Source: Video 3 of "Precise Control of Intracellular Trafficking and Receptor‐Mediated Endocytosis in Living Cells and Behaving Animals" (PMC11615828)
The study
The authors build a system meant to tether chosen vesicles to cytoskeletal tracks using inducible dimerization, and test it in cultured cells and worms. In the version used here, the drug rapamycin is the dimerizer for two protein domains, FKBP and FRB.

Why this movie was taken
It is an early test of the design, using FRET imaging in living COS7 cells given 100 nM rapamycin. Both cells express EMTB-CFP-FRB, a microtubule-binding label. The upper row also has cytosolic mNeon-FKBP, not targeted to any vesicle; the lower row has LAMP1-mNeon-FKBP, which labels lysosomes. Columns, left to right: CFP (cyan-blue), mNeon (green, labelled "Neon"), and the FRET/CFP ratio in pseudocolour (no colour key shown). FRET between CFP and mNeon depends on their being very close together. One frame every 10 s, with a printed clock from 0 to 180 s; the exact frame of drug addition is not marked. Scale bar 10 µm.

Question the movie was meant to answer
After rapamycin, does the mNeon distribution or the FRET/CFP signal change in either cell, and if so when and where?

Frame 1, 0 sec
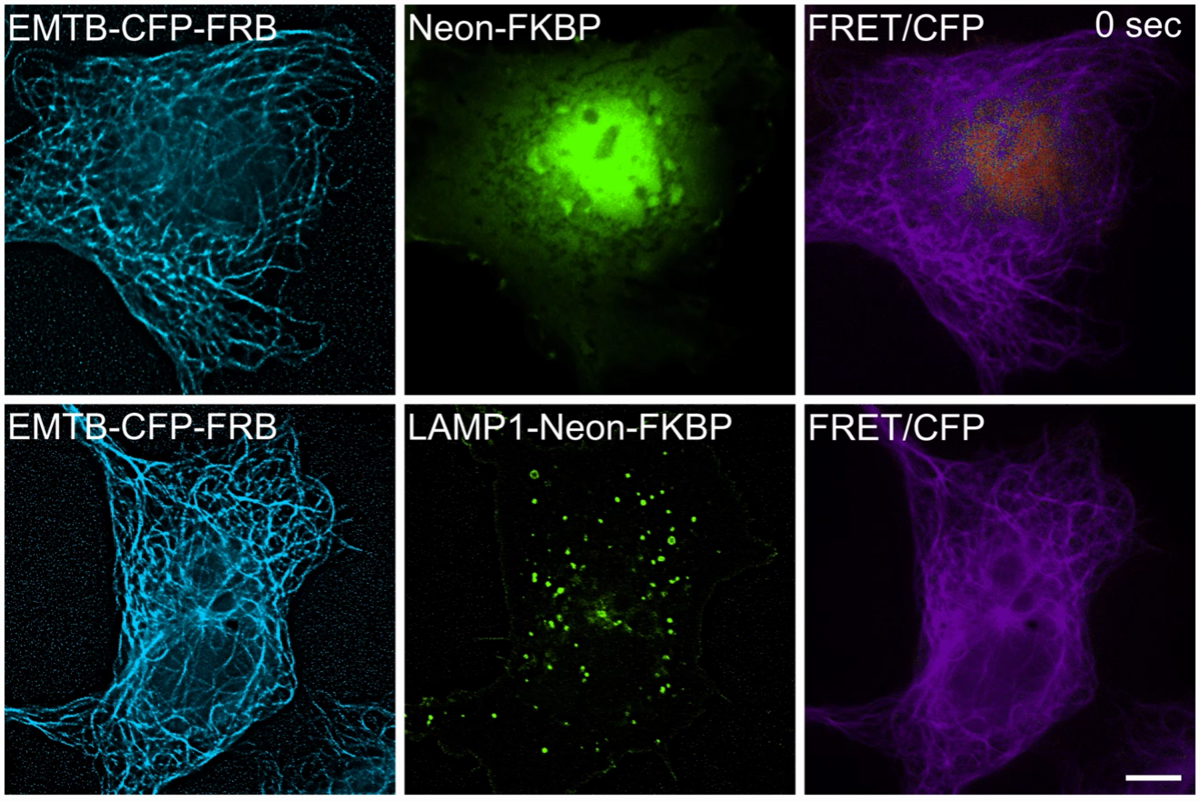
Two COS7 cells carry the halves of a chemically inducible tether. EMTB holds CFP-FRB along microtubules, while FKBP rides either on freely diffusing mNeon (upper cell) or on LAMP1, presumably facing the cytosol from the lysosome membrane (lower cell). Rapamycin enters cells readily and bridges FKBP to FRB. Bound cytosolic mNeon should therefore collect on filaments and raise FRET, whereas lysosomes, normally driven along microtubules by kinesins and dynein, could form FRET-positive contacts only where their membranes touch a track.

At 0 s neither cell shows clear tethering. In the upper cell mNeon-FKBP is diffuse, brightest over the nuclear region with dark, nucleolus-like gaps, and it traces no filaments even though EMTB reveals a dense microtubule array. In the lower cell LAMP1 marks separate lysosomes, some resolved as rings with membrane label around an unlabelled lumen, plus a cluster where microtubules converge near the cell centre, probably the organizing centre.

FRET/CFP is uniformly low along microtubules in both cells. The raised ratio in the upper cell's centre matches the densest mNeon rather than the filaments, so it probably reflects spectral bleed-through or directly excited mNeon where CFP is sparse, not binding. This looks like the unbound baseline, although drug timing is unmarked.

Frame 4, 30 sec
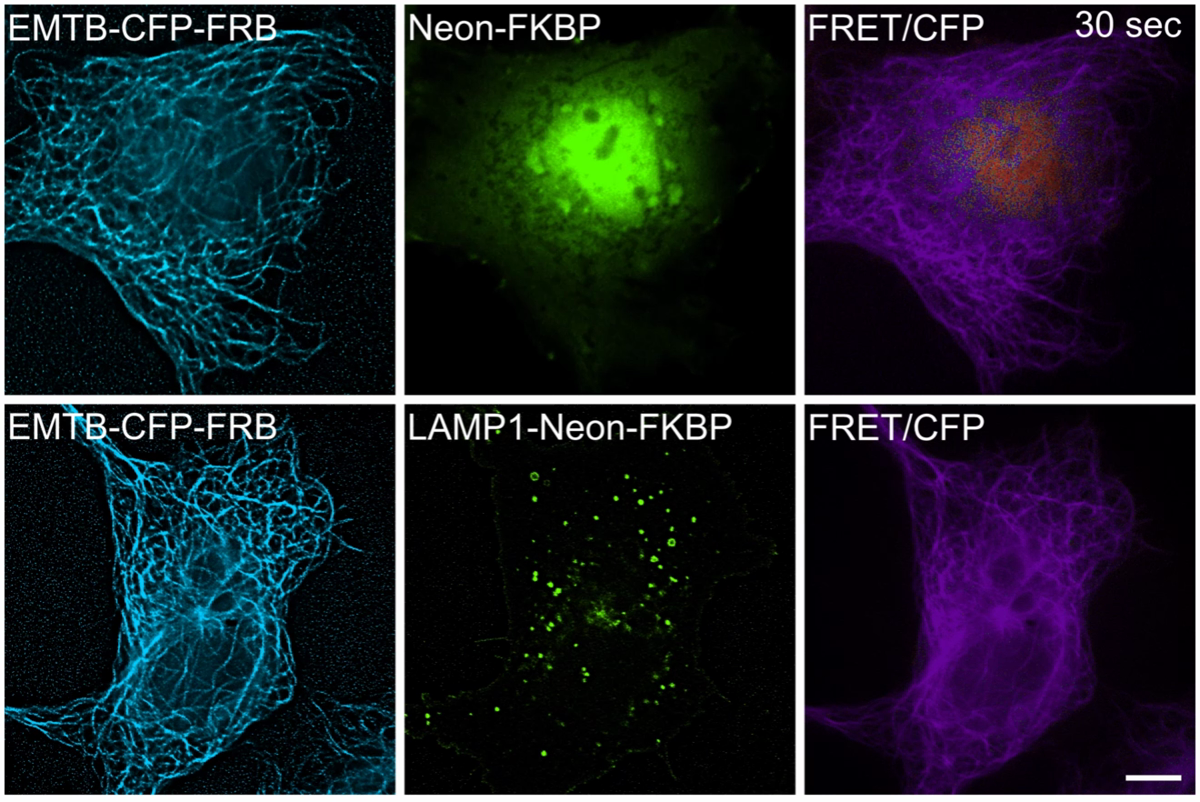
Neither cell shows tethering yet. In the upper cell, mNeon-FKBP stays diffuse and brightest over the nuclear region, with no filaments emerging. A soluble protein this size should diffuse across a cell within seconds, so travel to the microtubules is unlikely to be the limit. Either rapamycin has not been added, or too few FKBP–rapamycin–FRB bridges have formed. The raised central ratio persists without spreading along microtubules, which still fits bleed-through or direct mNeon excitation better than binding.

In the lower cell, FRET/CFP remains low along the whole array, including where lysosomes sit, and the lysosomes are in traffic. About a quarter of those outside the central cluster shift by more than half a micrometre in each 10 s, some by more than 1 µm, probably on motor-driven runs. After 30 s only about half the starting positions still hold a lysosome, while others, including a large ring near the upper edge, stay put. This mixture of runs and pauses is the baseline: stillness of a single lysosome would not show capture, but loss of the moving fraction could. The microtubule layout is largely preserved over these 30 s.

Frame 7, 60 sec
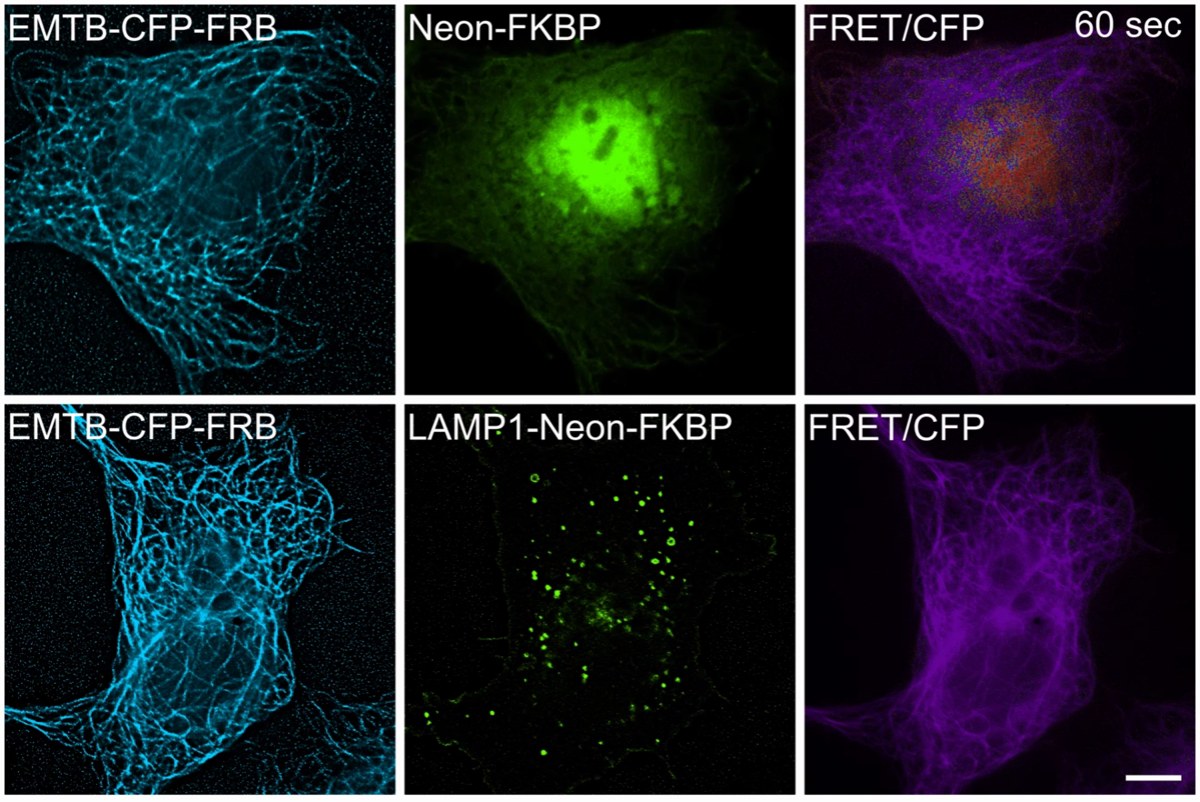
Rapamycin has now probably begun bridging FKBP to FRB in the upper cell. Its mNeon-FKBP is still diffuse at 50 s, but by 60 s it traces faint filaments in the thin lower and outer margins, matching the EMTB-labelled microtubules. The peripheral cytoplasm brightens while the halo around the nucleus shrinks, as expected if microtubules capture soluble protein and drain the free cytosolic pool. The nuclear pool stays bright, probably because a fusion of roughly 40 kDa leaves through nuclear pores more slowly than it diffuses through cytosol. FRET/CFP may be starting to rise on a few peripheral microtubules, especially near the upper margin, but most remain low, so few CFP molecules probably have a bound partner yet.

The lower cell shows no comparable response. Its lysosomes are still in traffic, with about a quarter shifting by more than half a micrometre every 10 s, as in the first 30 s, and its microtubules stay FRET-low at lysosomes and between them. Membrane-confined FKBP can reach only the FRB beside each lysosome, so sparse contacts could go undetected.

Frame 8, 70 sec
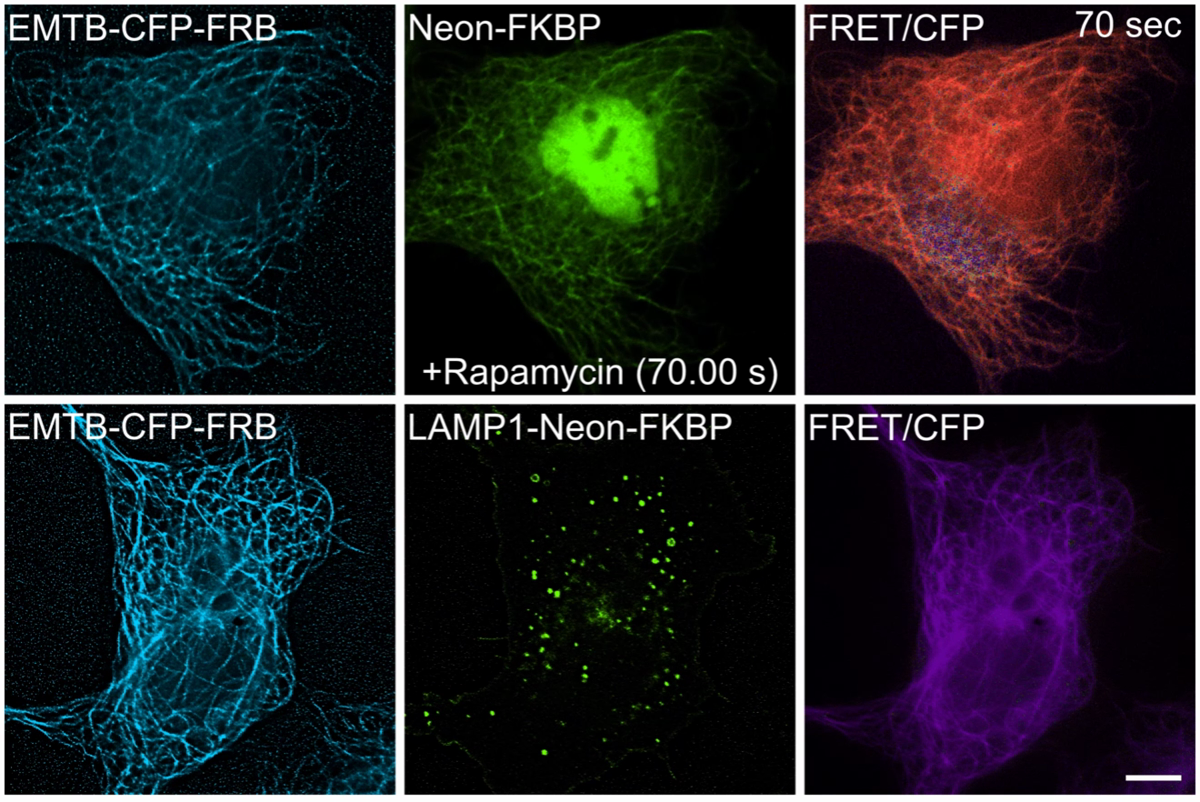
Rapamycin now couples cytosolic mNeon-FKBP to FRB across nearly the whole microtubule array of the upper cell. The mNeon label traces the EMTB network from the perinuclear region to the margins, and the loss of the cytosolic halo leaves the nucleus sharply outlined, as expected if microtubules sequester the free pool faster than the nucleus can release its own.

FRET/CFP jumps along the same filaments within 10 s, while their CFP falls by about 24%. CFP falls only about 8% in the lower cell and in its LAMP1-negative neighbour, so donor quenching by bound mNeon is a likely cause of most of the extra loss. A patch of dense microtubules beside the nucleus keeps mixed, lower ratios, probably because its abundant FRB is not yet as fully occupied. Without a colour key, the size of the FRET rise remains unknown.

The on-screen rapamycin label reads 70 s, yet faint binding preceded it, so it may mark treatment time or lag the true addition.

Lysosomes in the lower cell are starting to slow: about 16% shift by more than half a micrometre in this interval, down from about a quarter before. Nearly all of them and the microtubules remain FRET-low, so the first tethers may be too few to detect by FRET.

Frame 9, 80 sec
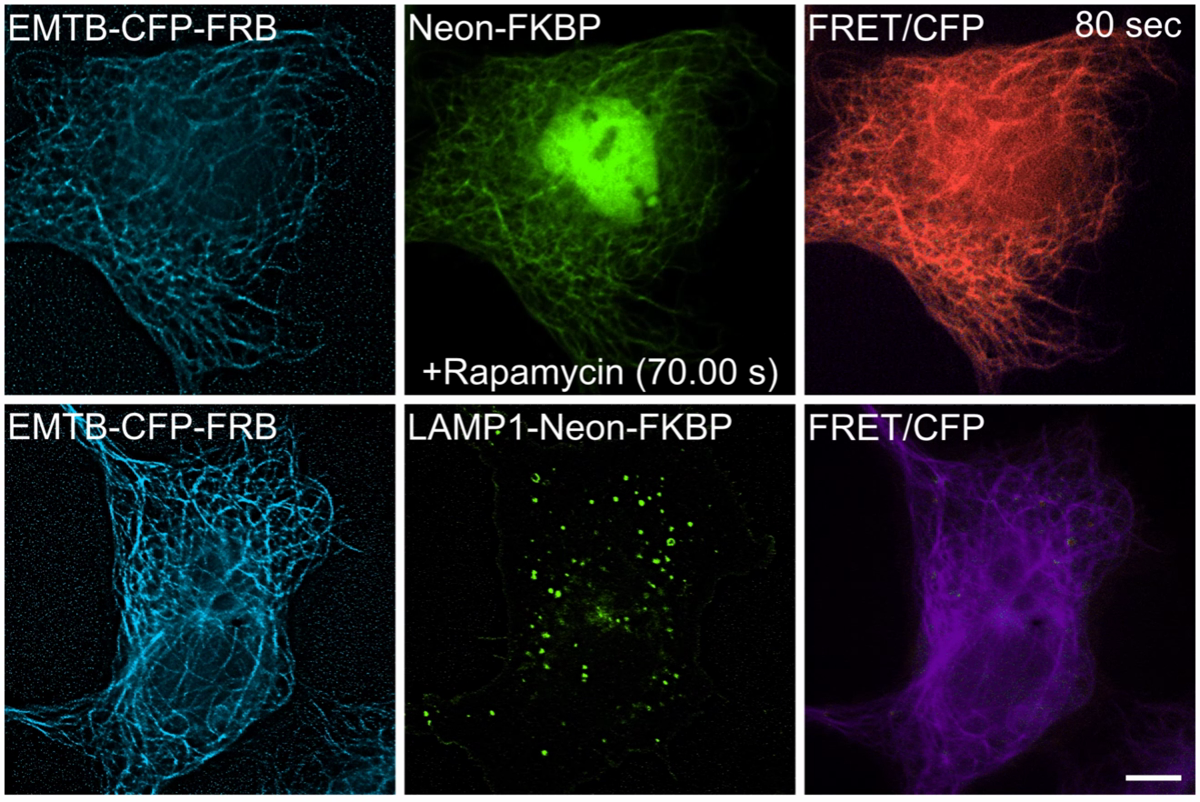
The upper cell's microtubules now appear to hold bound mNeon-FKBP along the whole array. The lagging patch beside the nucleus has caught up within 10 s, its mixed low ratios replaced by the same high FRET/CFP as its neighbours, which fits delayed local occupancy of FRB. Filaments there stand out in the mNeon label too. The nucleus remains the brightest mNeon pool, so export through nuclear pores probably now limits further capture, while cytosolic binding nears its limit.

The lower cell gives its first clear sign of lysosome tethering, in contact and in motion. Small spots of raised FRET/CFP appear at roughly a third of LAMP1 lysosomes outside the central cluster, including a ring at the side of the cell and the large ring near the upper margin. Equally bright lysosomes gave almost no such spots earlier, so constant bleed-through is unlikely. At the same time under a tenth of lysosomes now shift by more than half a micrometre in 10 s, compared with a quarter before treatment. Rapamycin is therefore probably bridging FKBP to FRB where membrane meets microtubule and halting lysosomes on the tracks beside them. A faint ratio rise elsewhere also occurs in the LAMP1-negative neighbour, so it need not be binding.

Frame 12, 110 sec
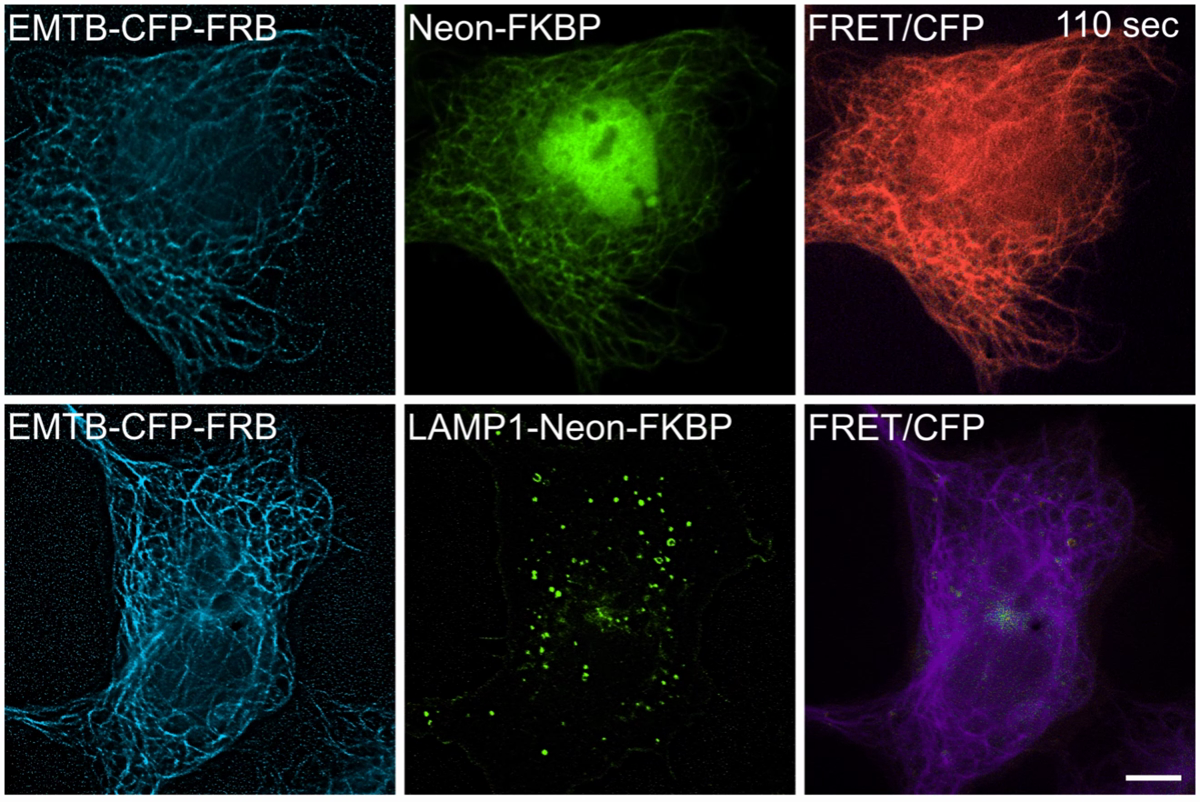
Rapamycin now links LAMP1 to microtubules most strongly at the lower cell's centre. FRET/CFP clearly rises there at 90 s, then strengthens through 110 s in a patch matching the LAMP1 cluster where microtubules converge. Crowded membranes and dense tracks probably give FKBP and FRB many chances to meet. Contacts spread among the other lysosomes too: the share with raised FRET/CFP grows from about a third to about two thirds, while most microtubule length stays comparatively low because membrane-bound FKBP cannot spread along it. Lysosome traffic has nearly stopped. About nine in ten positions still hold a lysosome after 30 s, compared with half before treatment, although the cell's LAMP1-marked edge keeps ruffling. Local anchoring fits this, because EMTB is not a motor and would hold lysosomes rather than carry them.

In the upper cell, FRET/CFP stays near its plateau along the array. The nuclear mNeon pool gradually dims while microtubule-bound label persists or sharpens, supporting slow nuclear release of FKBP followed by capture on microtubules. Photobleaching may contribute, but alone it should dim the filaments too.

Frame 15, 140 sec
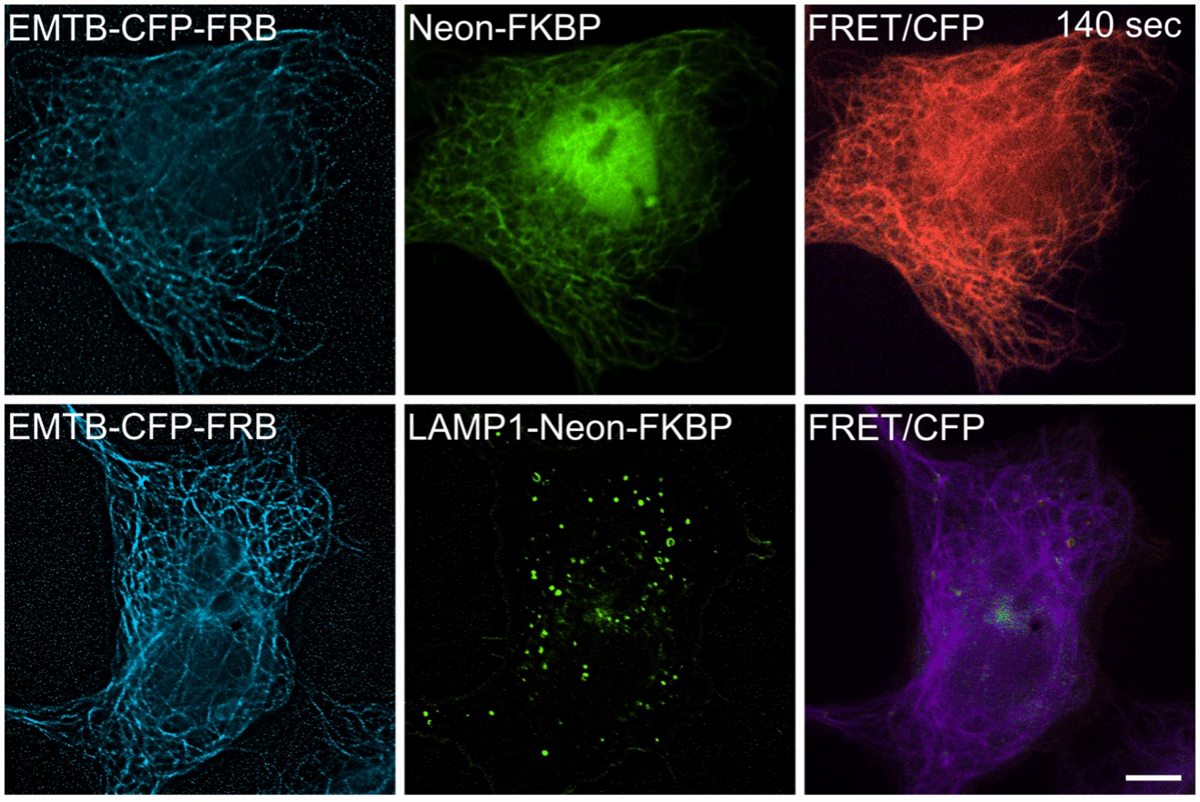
Rapamycin's tethers now hold in both cells, and little new binding is visible. In the upper cell FRET/CFP stays near its plateau along the microtubules, as expected because rapamycin joins FRB and FKBP into a tight heterodimer (PMC3641059). The nuclear mNeon pool keeps dimming slightly while filaments stay distinct, so microtubules probably still capture the few molecules leaving the nucleus. With most accessible FRB perhaps already occupied, or the ratio display near its upper limit, these additions barely change FRET. The diffuse high ratio over the nucleus may include mNeon bleed-through, so it is weak evidence for binding there.

In the lower cell the FRET patch at the central LAMP1 cluster persists, perhaps slightly broader, and about two thirds of the other lysosomes keep raised FRET/CFP. The microtubules between them remain comparatively FRET-low, consistent with lysosomes engaging only a small fraction of FRB. Lysosomes stay arrested, with over four fifths of positions unchanged after 30 s. Since about half had shifted over 30 s before treatment, this is a real loss of movement rather than a continuation of ordinary pausing, and tethering is its most likely cause.

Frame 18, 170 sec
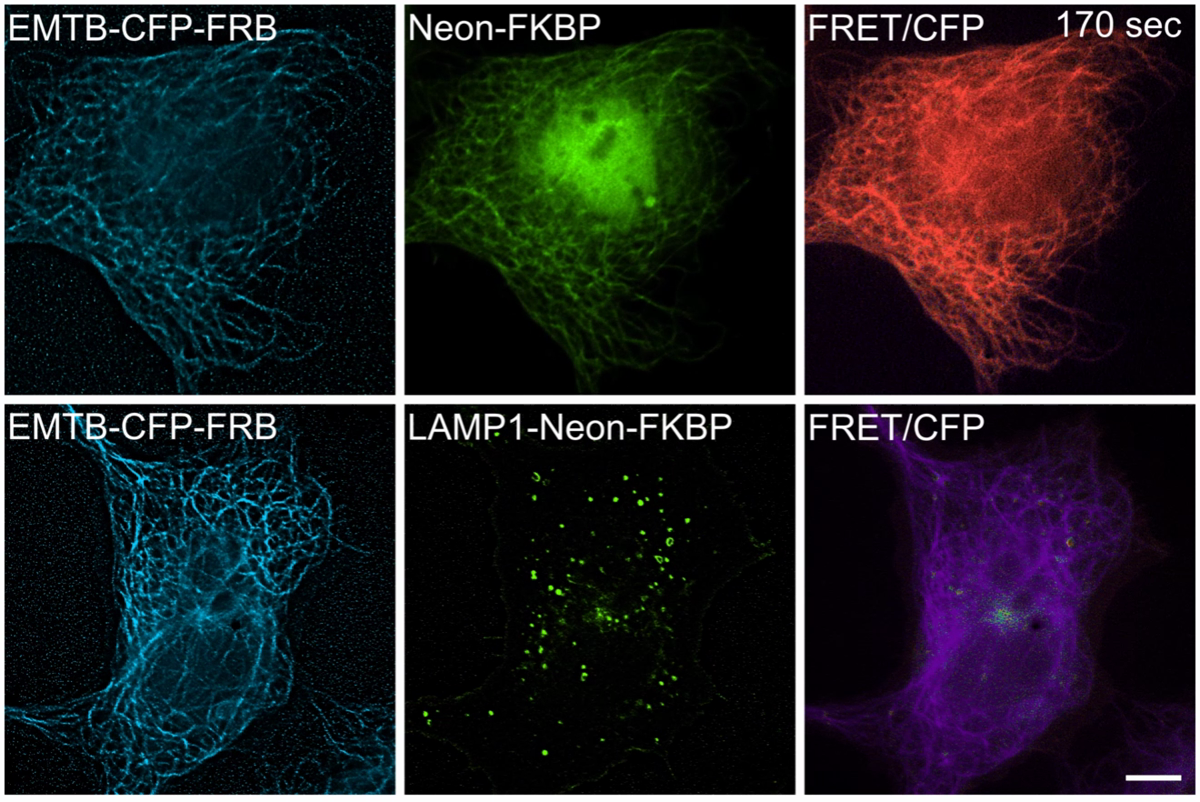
Both cells now hold a steady tethered state, with no clear new site of binding appearing. In the upper cell, FRET/CFP stays high along the whole microtubule array, so FKBP–rapamycin–FRB bridges persist as filaments shift slightly. The nuclear mNeon-FKBP pool dims a little further, but the filaments do not clearly brighten. Slow nuclear export followed by capture remains plausible, yet over this interval photobleaching could explain much of the loss.

In the lower cell, FRET/CFP is still raised at the central LAMP1 cluster and at roughly two thirds of the other lysosomes, including the rings at the side and near the upper margin, while the tracks between them stay comparatively low. The central patch neither spreads nor fades consistently, so lysosomes have perhaps engaged most of the FRB within reach. They remain arrested: more than four fifths of positions are unchanged after 30 s, while the ruffling cell edge and the microtubules still move. The contrast between cells supports the design: attaching FKBP to a membrane restricts where rapamycin can join it to microtubules.

